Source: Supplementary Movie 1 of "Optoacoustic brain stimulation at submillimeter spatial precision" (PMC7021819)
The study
The authors built a fiber-optoacoustic converter (FOC), an optical fiber with a coated ball-shaped tip about 600 µm wide that turns nanosecond laser pulses into ultrasound pulses, and test what it does to neurons in culture and in mouse brain.

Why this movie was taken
It is part of the culture tests and is described as repeated FOC stimulation of primary cortical neurons. Cells are from embryonic day 18 rats, 18 to 22 days in culture, loaded with the calcium indicator Oregon Green 488 BAPTA-1 dextran (brighter when calcium rises). Single panel, wide-field fluorescence, 20x objective, 20 frames per second; the printed clock runs from 0.00 to 24.95 s. False colour, apparently dark blue (low) through green and yellow to white (high). The text describes eight laser bursts, each 200 ms, with 2 s between bursts; this movie probably shows that protocol. Burst times are not marked in the two frames seen. In these tests the tip was generally about 100 µm above the focal plane, at the centre of the field. No scale bar is visible.

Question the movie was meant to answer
Does the neurons' calcium signal or appearance change during repeated stimulation, and if so in which cells, when and how consistently?

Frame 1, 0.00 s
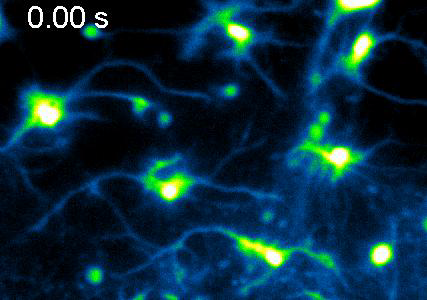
These are rat cortical neurons after about three weeks in culture, an age at which such cells usually have branched dendrites, working synapses and spontaneous network firing. At rest, pumps and exchangers hold cytosolic calcium near 100 nM. Action potentials open voltage-gated channels, and NMDA receptors and internal stores can add more, so the soma brightens within tens of milliseconds and takes a second or so to recover. The experiment asks whether pressure pulses can trigger that entry, perhaps by straining the membrane and its mechanosensitive channels, and whether cells recover enough to respond to each burst.

About half a dozen neurons keep compact somata and smooth, tapering, branched neurites, so they look structurally intact. Several small round bodies lack visible processes and are probably rounded or dying cells, or debris. Somata outshine neurites mainly because they are thicker and hold more dye; Oregon Green BAPTA-1 also fluoresces appreciably at resting calcium, so this brightness does not show that they are firing. The brightest somata reach the top of the display scale, which could hide rises there, making their dimmer margins and proximal dendrites more informative. One frame gives a baseline but cannot prove rest, and spontaneous firing will be the main rival explanation for any later rise.

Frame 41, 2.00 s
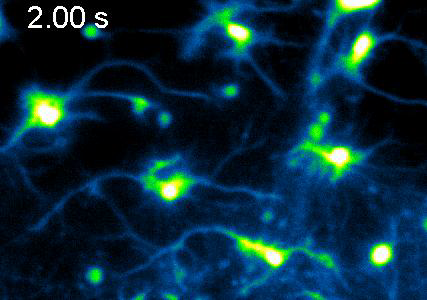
The neurons hold a steady calcium level over these two seconds. No soma, proximal dendrite or fine neurite brightens and recovers, and even the dimmer dendrites, where a rise would not be hidden by the display limit, stay at their starting level. A firing burst in this dye typically leaves a calcium rise that takes a second or so to clear, so a network-wide burst would probably have shown. Single spikes giving small, brief signals, or rises inside the brightest somata, could still be missed.

The steadiness suggests that calcium entry and extrusion are balanced, and it slightly weakens spontaneous firing as an explanation for later rises, although cultures at this age can stay silent for many seconds between bursts. Cell shapes and neurite paths are also unchanged. Because burst times are unmarked, this is probably the pre-stimulus baseline, but the frames cannot exclude a burst that drew no visible response.

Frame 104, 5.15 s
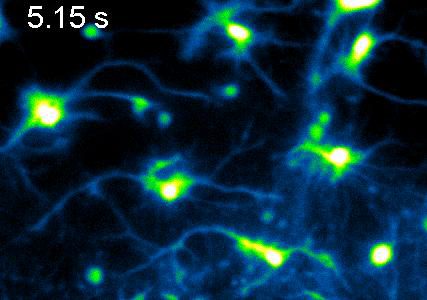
The neurons remain at their starting calcium level, now for about five seconds. No soma margin, proximal dendrite or fine neurite brightens and then decays. The neuron with many short processes, beside a touching pair of small round bodies, varies no more than the moment-to-moment flicker. A firing burst raising dendritic calcium for a second or so should have been visible here, so a strong, synchronous network burst is unlikely, although single spikes or rises inside the saturated somata could still be missed.

Calcium extrusion is probably still matching a small resting leak, and the absence of a slow upward drift argues against progressive membrane damage or calcium overload. Neurites also keep their paths and calibre. If the whole eight-burst train, about 16 s long, fits in this 25 s movie, it must begin by roughly 9 s, so this is probably still baseline or the very start of stimulation. It is too early to call the cells unresponsive.

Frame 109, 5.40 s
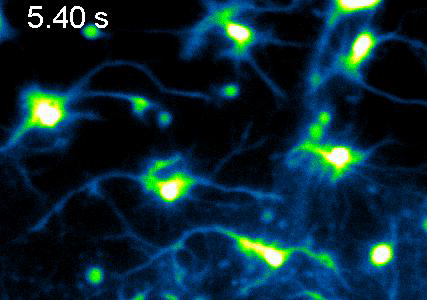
The neurons respond to the first marked burst: calcium apparently rises in every soma in view. The laser label runs from 5.20 to 5.35 s, and the soma margins begin to brighten at about 5.30 s and are still climbing at 5.40 s. The neuron with the curled process and the elongated neuron rise slightly ahead of the large left neuron, the oval soma and the neuron with many short processes. Entry is probably outpacing extrusion. Several isolated round bodies without processes brighten too, so either these are live, calcium-permeable cells or part of the signal is optical.

The diffuse background, probably glia and out-of-focus processes, instead dims from about 5.25 s. Opposite changes rule out a simple rise in illumination, but the dimming means some stimulus-linked optical or thermal effect is also present. Mechanically gated entry, voltage-gated channels and synaptic recruitment could all contribute, and these frames cannot separate them. The timing favours stimulation over chance firing, but one burst cannot settle it. Neurites keep their paths, and the first five seconds were baseline.

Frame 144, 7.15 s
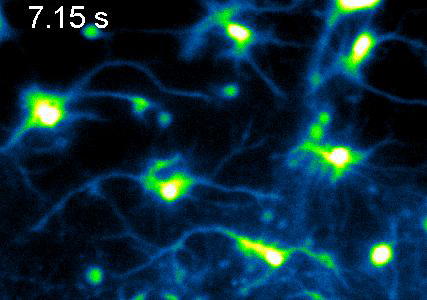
The neurons finish the first calcium rise and then clear it. Every soma peaks near 5.45 s and loses about half of its rise within roughly 0.2 s; only a few per cent remains by 7.15 s. The neuron with the curled process, the oval soma and the soma beside the large branching process recover in the same way as the others. Membrane pumps, sodium-calcium exchange and uptake into the endoplasmic reticulum probably do this, with the dye's own calcium binding slowing the decline. Saturated soma centres make the decay time approximate.

The background dimming is gone by about 5.55 s, while the somata stay bright well beyond it. This lag supports a real calcium transient rather than an optical effect lasting only as long as the stimulus. The thicker proximal processes of the curled-process and elongated neurons brighten and recover as well, so the load is not confined to the somata; the thinnest branches cannot be separated from the dimming around them. Isolated round bodies also rise and fall, so an intact neurite tree is not needed to give this signal. Unchanged neurites and near-complete recovery argue against lasting membrane rupture.

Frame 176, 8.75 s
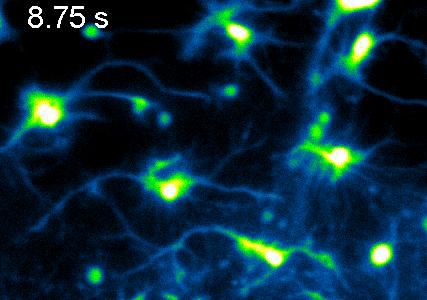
The neurons make a second clear calcium transient. The laser label shows from 7.20 to 7.35 s, but the background dimming begins only near 7.45 s, and the somata start upward within about 0.05 s of it. They peak near 7.65 s, then lose half the rise in about 0.2 s. If the dimming marks the pulses themselves, the printed label gives the burst time only approximately. Neuronal calcium following the later event rather than the label ties it more tightly to the stimulus.

All visible neurons respond, including the one with the curled process, and their thicker proximal processes brighten with them. Small isolated round bodies again rise as well. The cells therefore had recovered enough calcium gradient and channel availability to respond after about two seconds, and chance firing becomes less likely.

By 8.75 s the somata remain about a tenth to a sixth of a peak above their pre-stimulus level, while the background does not. Extrusion and uptake still work, but probably leave a small tail of calcium. Neurites keep their paths.

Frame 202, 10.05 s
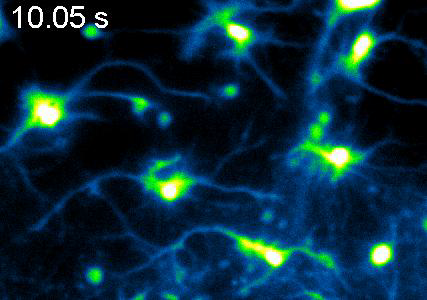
The neurons make a third calcium transient, again just after a marked burst. Somata are still slightly above their original level when the laser label appears at 9.20 s and change little until about 9.40 s, just after the background begins to dim. They then rise together, peak near 9.55 s and have fallen to about 30% of a peak above the original baseline by 10.05 s. Calcium probably builds up over the roughly 200 ms of dimming, then clears more slowly.

The second dimming came about 2.2 s after the first and the third about 1.9 s after the second, and the cells follow this uneven spacing closely. Three matching responses that track the stimulus rather than a fixed beat make chance firing unlikely, with little sign of desensitization so far.

Every visible neuron takes part, and the neuron with the curled process is among the strongest. Its main process also brightens. Small round bodies brighten again, so the movie does not show that an excitable cell with intact neurites is required. Mechanical and synaptic drive remain unseparated.

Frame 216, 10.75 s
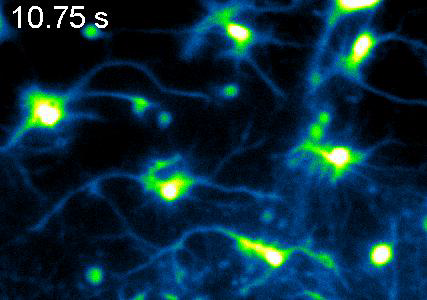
The neurons clear the tail of the third calcium load between bursts. From 10.05 to 10.75 s the large left neuron, the curled-process neuron, the elongated neuron and the neuron with many short processes all fall from about 30% to about 15% of a peak above their original level. Pumps, exchangers and store uptake are probably working more slowly here than in the first few tenths of a second, as their drive falls when calcium nears rest.

Recovery is therefore not complete. The first gap ended only a few per cent of a peak above baseline, while this one ends clearly higher, and the diffuse background does not share the offset. A small residue of calcium probably carries over from burst to burst at this spacing, although a slow tail of calcium leaving the dye could look similar.

No cell brightens in this laser-free stretch, which supports the link between the earlier rises and the bursts: spontaneous firing would not be expected to respect the gaps. Neurite paths are unchanged. If the spacing holds near 2 s, the next burst should come near 11.20 s, with the cells starting slightly above baseline.

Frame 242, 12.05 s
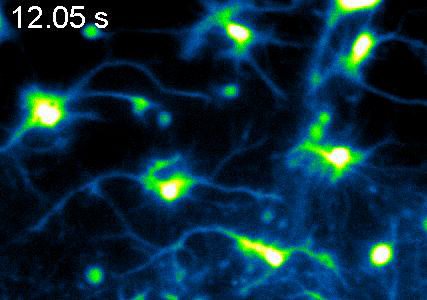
The neurons make a fourth calcium transient, on the predicted schedule. The laser label appears at 11.20 s, the background dims from about 11.40 s, and the somata climb between 11.40 and 11.50 s, the curled-process and elongated neurons slightly ahead of the rest. They peak near 11.55 to 11.60 s and have lost about two thirds of the peak by 12.05 s. Calcium again builds up over the dimming and then falls as pumps and exchangers catch up.

The early rise in two neighbouring cells near the middle of the field could mean stronger pressure under the tip or faster entry. The difference is only about 0.03 s, however, and saturation could bias it.

Because the burst time was predicted, chance firing is now an unlikely explanation. All visible neurons respond at similar size to earlier bursts, so any channel inactivation or store depletion is probably small. Thicker proximal processes brighten with their somata, including the main process of the curled-process neuron. Small isolated round bodies also rise, so part of the signal does not depend on visible neurites.

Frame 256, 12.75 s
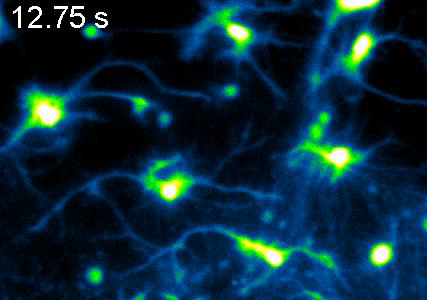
The neurons go on clearing the fourth calcium load. Between 12.05 and 12.75 s the large left neuron, the neuron with many short processes, the curled-process neuron and the elongated neuron fall from roughly a third to about 11 to 15% of a peak above their original level. All follow nearly the same slow course, leaving a tail that pumps and exchangers probably remove more slowly, as their rate falls when calcium nears rest.

The level reached is about the same as at the end of the previous gap. A small calcium residue thus seems to have settled rather than kept growing, as expected if faster removal at higher calcium balances each new load.

No soma or dendrite brightens in this laser-free gap, so the bursts do not seem to have tipped the culture into self-sustained network firing, although single spikes could be missed. Neurite calibre shows no obvious change after four bursts, which argues against accumulating membrane leak. On the roughly 2 s schedule, the fifth burst should come near 13.20 s.

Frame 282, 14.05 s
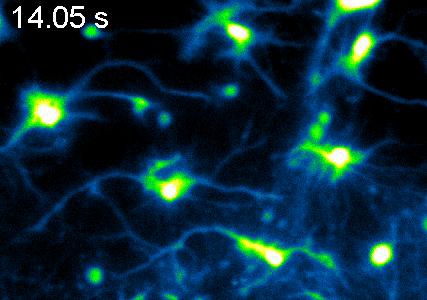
The neurons make a fifth calcium transient, again at the predicted time. The laser label appears at 13.20 s, the background dims from about 13.35 s, and all visible somata are rising by 13.40 s. They peak near 13.50 to 13.55 s and are down to about 30% of a peak above the original baseline by 14.05 s. Response size shows no obvious trend, so the entry pathway probably recovers between bursts, although saturation hides small changes.

The curled-process neuron responds as clearly as the rest, and its thicker main process brightens with it. Its thin descending branch stands out more from its surroundings, but mainly because the background darkens, so calcium entry there is unproven. Small isolated round bodies rise again.

Laser heating is another possible drive. In tests of this fiber design, 200 ms of laser warmed the tip surface by 1.6 °C (PMC8941197). Warming usually dims such dyes, which could help explain the background dimming but not the brightening of the somata; heat acting on channels is not excluded.

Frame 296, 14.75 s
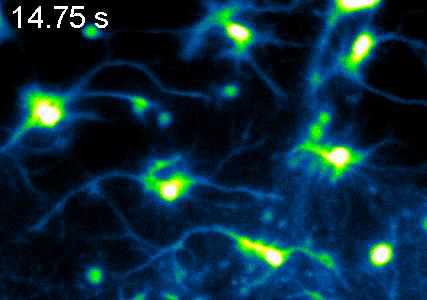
The neurons clear more of the fifth calcium load. From 14.05 to 14.75 s the large left neuron, the neuron with many short processes, the curled-process neuron and the elongated neuron fall from about 30% to about 14 to 21% of a peak above their original level. The last part of extrusion is therefore resolvable: it is slow, shared by all these cells, and incomplete when the gap ends.

The cells end this gap close to where they ended the last two, so the small calcium residue is roughly steady. Entry and removal probably balance over each cycle.

The thin descending branch of the curled-process neuron changes no more than noise here. Thin dendrites have a high membrane-to-volume ratio and usually clear calcium quickly, so any load could already be gone, but this gap gives no evidence for it.

No cell fires a visible calcium transient in this laser-free gap, so five bursts have not left the culture in self-sustained activity. The sixth should come near 15.20 s.

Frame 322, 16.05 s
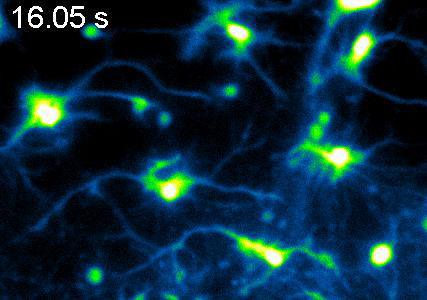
The neurons make a sixth calcium transient, again on schedule. The laser label appears at 15.20 s, the background dims from about 15.30 s, and every visible soma is well into its rise by 15.40 s. They peak near 15.50 s and are down to about 25 to 35% of a peak above the original baseline by 16.05 s. The response shows no obvious fatigue, though saturation could hide a modest change.

The curled-process and elongated neurons reach half of their rise about 0.03 s before the others, as after earlier bursts. No wave travels outward from them: the large left neuron, the oval soma and the neuron with many short processes rise almost together. The tip, about 600 µm wide, probably delivers pressure to all of them at once, with stronger drive or faster entry in the first two. Synapses recruit neighbours within milliseconds, too fast for this sampling to separate. In work with piezoelectric ultrasound, cultured cortical neurons still responded with synaptic receptors blocked (PMC8789820), so synaptic relay may not be needed.

Thicker processes brighten with their somata. Small isolated round bodies rise again too.

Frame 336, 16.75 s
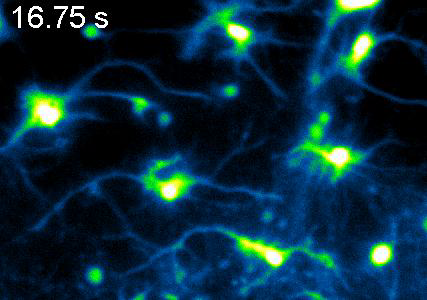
The neurons go on clearing the sixth calcium load. From 16.05 to 16.75 s the large left neuron, the curled-process neuron and the elongated neuron fall from about 25 to 30% to about 20 to 23% of a peak above their original level, and the neuron with many short processes from about 34 to 30%. The fall looks smaller than in earlier gaps, but the diffuse background and the round bodies drift up slightly near its end, so part of this is a shared brightness wobble rather than slower extrusion.

The small calcium residue seen since the third burst is still present. It remains well below the size of one response, so the cells should meet the next burst with most of their calcium gradient and buffering intact.

The descending branch of the curled-process neuron does not fade beyond noise.

No soma or dendrite fires a visible transient in this laser-free gap. The seventh burst should come near 17.20 s.

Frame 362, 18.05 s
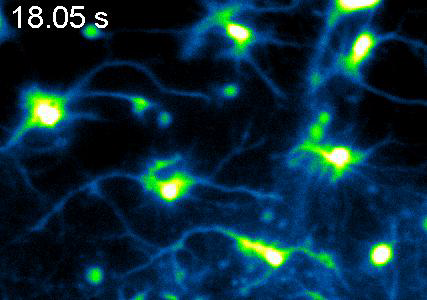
The neurons make a seventh calcium transient, again on schedule. Somata change little while the laser label shows at 17.20 to 17.35 s; the background dims from about 17.40 s and the somata rise steeply between 17.40 and 17.50 s. They peak near 17.55 to 17.60 s and are down to about a third of a peak above the original baseline by 18.05 s. Entry still briefly outpaces removal after each burst, without obvious fatigue within the limits set by saturation. The rise is slightly smaller than before, but it starts from a slightly raised level.

The dye is linked to dextran, a large polymer that should escape only through sizeable membrane pores. Neurons and their processes show no stepwise dimming after seven bursts, so large, lasting pores are unlikely, although small, quickly resealing ones could still admit calcium. A faint round body has dimmed by several per cent since the train began, which could be bleaching or dye loss.

The curled-process soma responds as strongly as any other, and its main process brightens with it. Several isolated round bodies also rise.

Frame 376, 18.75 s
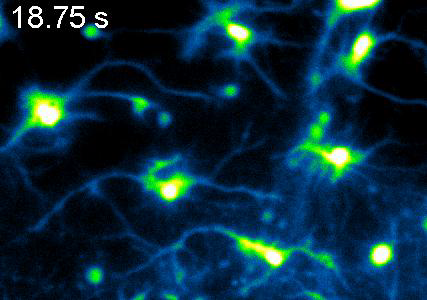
The neurons clear most of what is left of the seventh calcium load. From 18.05 to 18.75 s the large left neuron, the curled-process neuron and the elongated neuron fall from about a third to about 13 to 17% of a peak above their original level, and the neuron with many short processes from about 41 to 23%. This matches recovery after the third to fifth bursts, so pumps and exchangers are probably not being overloaded, and the ATP and sodium gradient they depend on are probably holding up.

A small residue remains, about the same as in those gaps. At this spacing the cells seem to have reached a steady cycle in which removal in the gap nearly, but not fully, matches entry during the burst.

The descending branch of the curled-process neuron does not fade beyond noise, so it adds nothing on where calcium enters.

No soma or dendrite shows a visible spontaneous transient. If the protocol has eight bursts, the last should come near 19.20 s; the seconds after it will then test whether these transients stop with the stimulus.

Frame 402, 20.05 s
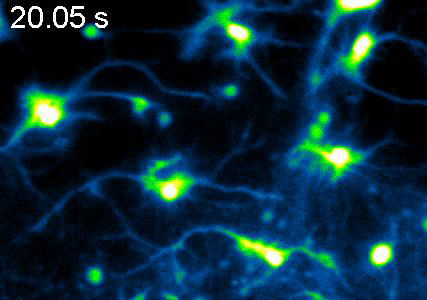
The neurons make an eighth calcium transient, again on schedule. The laser label appears at 19.20 s, the background dims from about 19.25 s, and the somata are rising by 19.30 s. They peak near 19.45 s and are down to about 30 to 35% of a peak above the original baseline by 20.05 s. All visible neurons, including the curled-process one, have now responded to all eight bursts, with peaks that differ little from burst to burst within the limits of saturation. The lag from label to rise has varied between bursts, but the lag from background dimming to rise has stayed within about 0.1 s.

Such repeatability suits a pathway that resets within two seconds, such as mechanosensitive or voltage-gated channels. Store release could contribute, but would need quick refilling. In related work, tetrodotoxin abolished responses to a smaller optoacoustic fiber (PMC8277806) but only partly reduced responses to piezoelectric ultrasound (PMC8789820), so spikes and direct calcium entry are both plausible here.

Thicker processes brighten with their somata, and several isolated round bodies rise as well.

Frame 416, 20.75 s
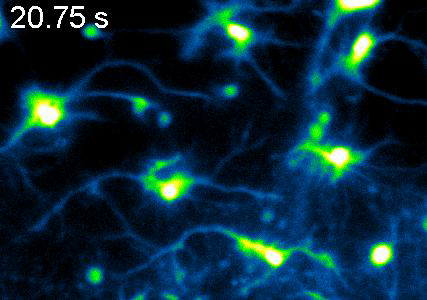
The neurons clear most of the eighth calcium load. From 20.05 to 20.75 s the large left neuron, the neuron with many short processes and the curled-process neuron fall from about 30 to 37% to about 10% of a peak above their original level, and the elongated neuron slightly further. The descending dendrite of the curled-process neuron shows no fading I would separate from noise.

A small residue is still there, as in every gap since the second burst, so removal has not quite kept pace with entry at this rhythm. It is far smaller than one response, and no after-discharge follows, so the cells are not being driven toward overload.

The next moments matter most. If eight bursts complete the protocol, no laser should fire near 21.20 s, and the residue should drain away. A network merely oscillating about every two seconds, or entrained to that rhythm, might still produce a calcium rise then; stimulus-driven cells should stay quiet.

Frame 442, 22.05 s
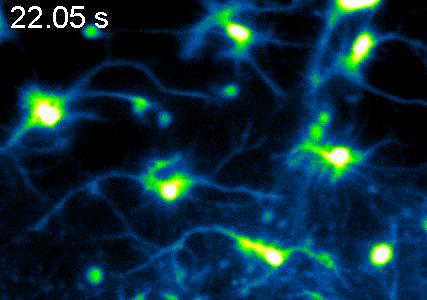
The neurons stay quiet at the moment a ninth calcium rise would have been due, and they use the pause to drain the last calcium residue. No laser mark and no background dimming appear near 21.20 s. The somata do not rise; they slip from about 10% to within about 5% of a peak of their original level by 21.5 s, and most stay near there to 22.05 s. After each of the eight bursts, by contrast, every soma had risen sharply.

The skipped beat argues against a network oscillating by itself, or carrying on a rhythm learned from the bursts. Calcium entry apparently needs each new stimulus, so the responsible channels probably close soon after it, and any synaptic excitation dies out rather than reverberating. The return toward baseline once stimulation stops also shows that the residue between bursts was reversible, not a lasting leak. This does not show whether pressure, heat or light opens the channels; that would need separate controls.

Neurites keep their paths and brightness, with no sign of delayed calcium overload in the first seconds after the train.

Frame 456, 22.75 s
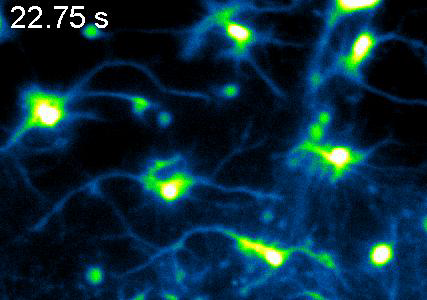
The neurons stay at rest, now more than three seconds after the eighth burst ended. From 22.05 to 22.75 s, the somata and proximal processes of the neuron with the curled process, the elongated neuron, the large left neuron and the neuron with many short processes vary only within flicker. Calcium removal is probably again just balancing the resting leak, with no visible delayed firing after the train.

The quiet also bears on slower pathways. In other cultures, mechanically disturbed astrocytes can release ATP and send calcium waves that spread over seconds; no such wave crosses the cells or the diffuse background here. That makes strong glial recruitment less likely, although astrocytes may carry too little dye to reveal one.

Neurites keep their paths and brightness, so there is still no sign of delayed injury. A second missed beat, near 23.20 s, would strengthen the dependence on stimulation.

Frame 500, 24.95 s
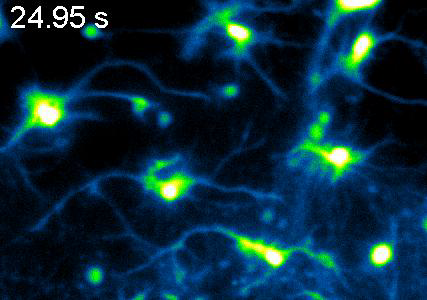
The neurons stay at rest to the end of the movie and skip a second beat. Near 23.20 s no laser mark, no background dimming and no driven calcium rise appear; a faint slow brightening around then is shared by somata, round bodies and background, so it is probably illumination. At 23.50 s, when a driven response should still have been large, the large left neuron, the neuron with many short processes, the curled-process neuron and the elongated neuron sit at baseline, and they stay there to 24.95 s. Over five seconds without another transient strengthen the case that each calcium entry needs its own stimulus.

Across the movie, every visible neuron gave eight stimulus-timed transients, with their thicker processes following. Recovery was fast at first, then slow, with a small residue between bursts that drained once stimulation stopped. Several isolated round bodies also responded, while a few faint ones changed little, so the signal is not limited to neurons with intact neurites. Neurites keep their paths and calibre, so acute injury is not evident, although delayed damage would need hours of follow-up. Saturated somata prevent ranking response sizes, and whether pressure, heat or synaptic relay opened the channels remains unresolved here.

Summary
Cultured cortical neurons hold resting calcium low by balancing a small leak against pumps and exchangers. Excitable channels, synapses and possibly mechanosensitive channels can admit more. For the first 5.2 s these cells showed no visible firing. Laser labels then appeared every 2 s from 5.20 to 19.20 s, eight in all.

After each burst, calcium apparently rose in every visible neuron, including the large left neuron, the neurons with many short processes and with the curled process, the elongated neuron and the oval soma. Thicker proximal processes followed. The rise began 0.05 to 0.3 s after the label, peaked about 0.25 to 0.45 s after it, and lost half its height in about 0.2 s, probably through extrusion and store uptake. From the second burst on, a residue of very roughly 10 to 30% of a peak remained in most neurons when the next burst came. No cell fired in the gaps. After the train, no driven rise came near 21.20 or 23.20 s, and the residue drained within about two to three seconds. Neurite paths and soma shape were much the same at the end as at 0.00 s, so acute damage is not evident.

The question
Mostly answered for timing and consistency. Calcium signal changed in all visible neurons after all eight bursts, with similar size and no obvious fatigue, while their lasting appearance did not. The quiet baseline to 5.15 s, the quiet gaps and the two missed beats make chance firing very unlikely. True size is not measurable, because false colour and saturated soma centres distort it. The thinnest neurites cannot be judged, because the background around them dims. Several small round bodies without visible processes also brightened, so they are either live cells or a sign that part of the signal is optical. The movie does not separate pressure, heat, light or synaptic relay. In related work an uncoated fiber gave no activation (PMC8277806), and cultured neurons responded to ultrasound with synaptic receptors blocked (PMC8789820).

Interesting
First, the diffuse background dims for about 0.2 s at each burst, as long as a burst should last. The dimming starts 0.05 to 0.3 s after the printed label, at uneven intervals of about 1.9 to 2.2 s, and the somata follow it with a steady lag. It probably marks the real pulses better than the label does. Confidence is fairly high for this timing and low for the cause. Tip heating of about 1.6 °C (PMC8941197) might dim the dye, and tip movement is another candidate. Defocus is less likely, since small round bodies do not widen. The soma signal outlasts the dimming, which favours calcium. A calcium-insensitive dye, a recorded laser trigger and an uncoated fiber would test it.

Second, calcium did not fully recover between bursts, yet the residue grew little after the third or fourth and drained afterwards. Removal probably speeds up as calcium rises until it balances entry. Confidence is moderate, because a slow brightness wobble adds to it. Varying the burst interval with unsaturated imaging would test it.

Third, the curled-process and elongated neurons reached half of their rise about 0.03 s before the others after every burst. Stronger pressure near the middle of the field, or different channels, could explain this. Confidence is moderate, since the lead is below one frame and saturation could bias it. Faster imaging while moving the tip would separate the two.

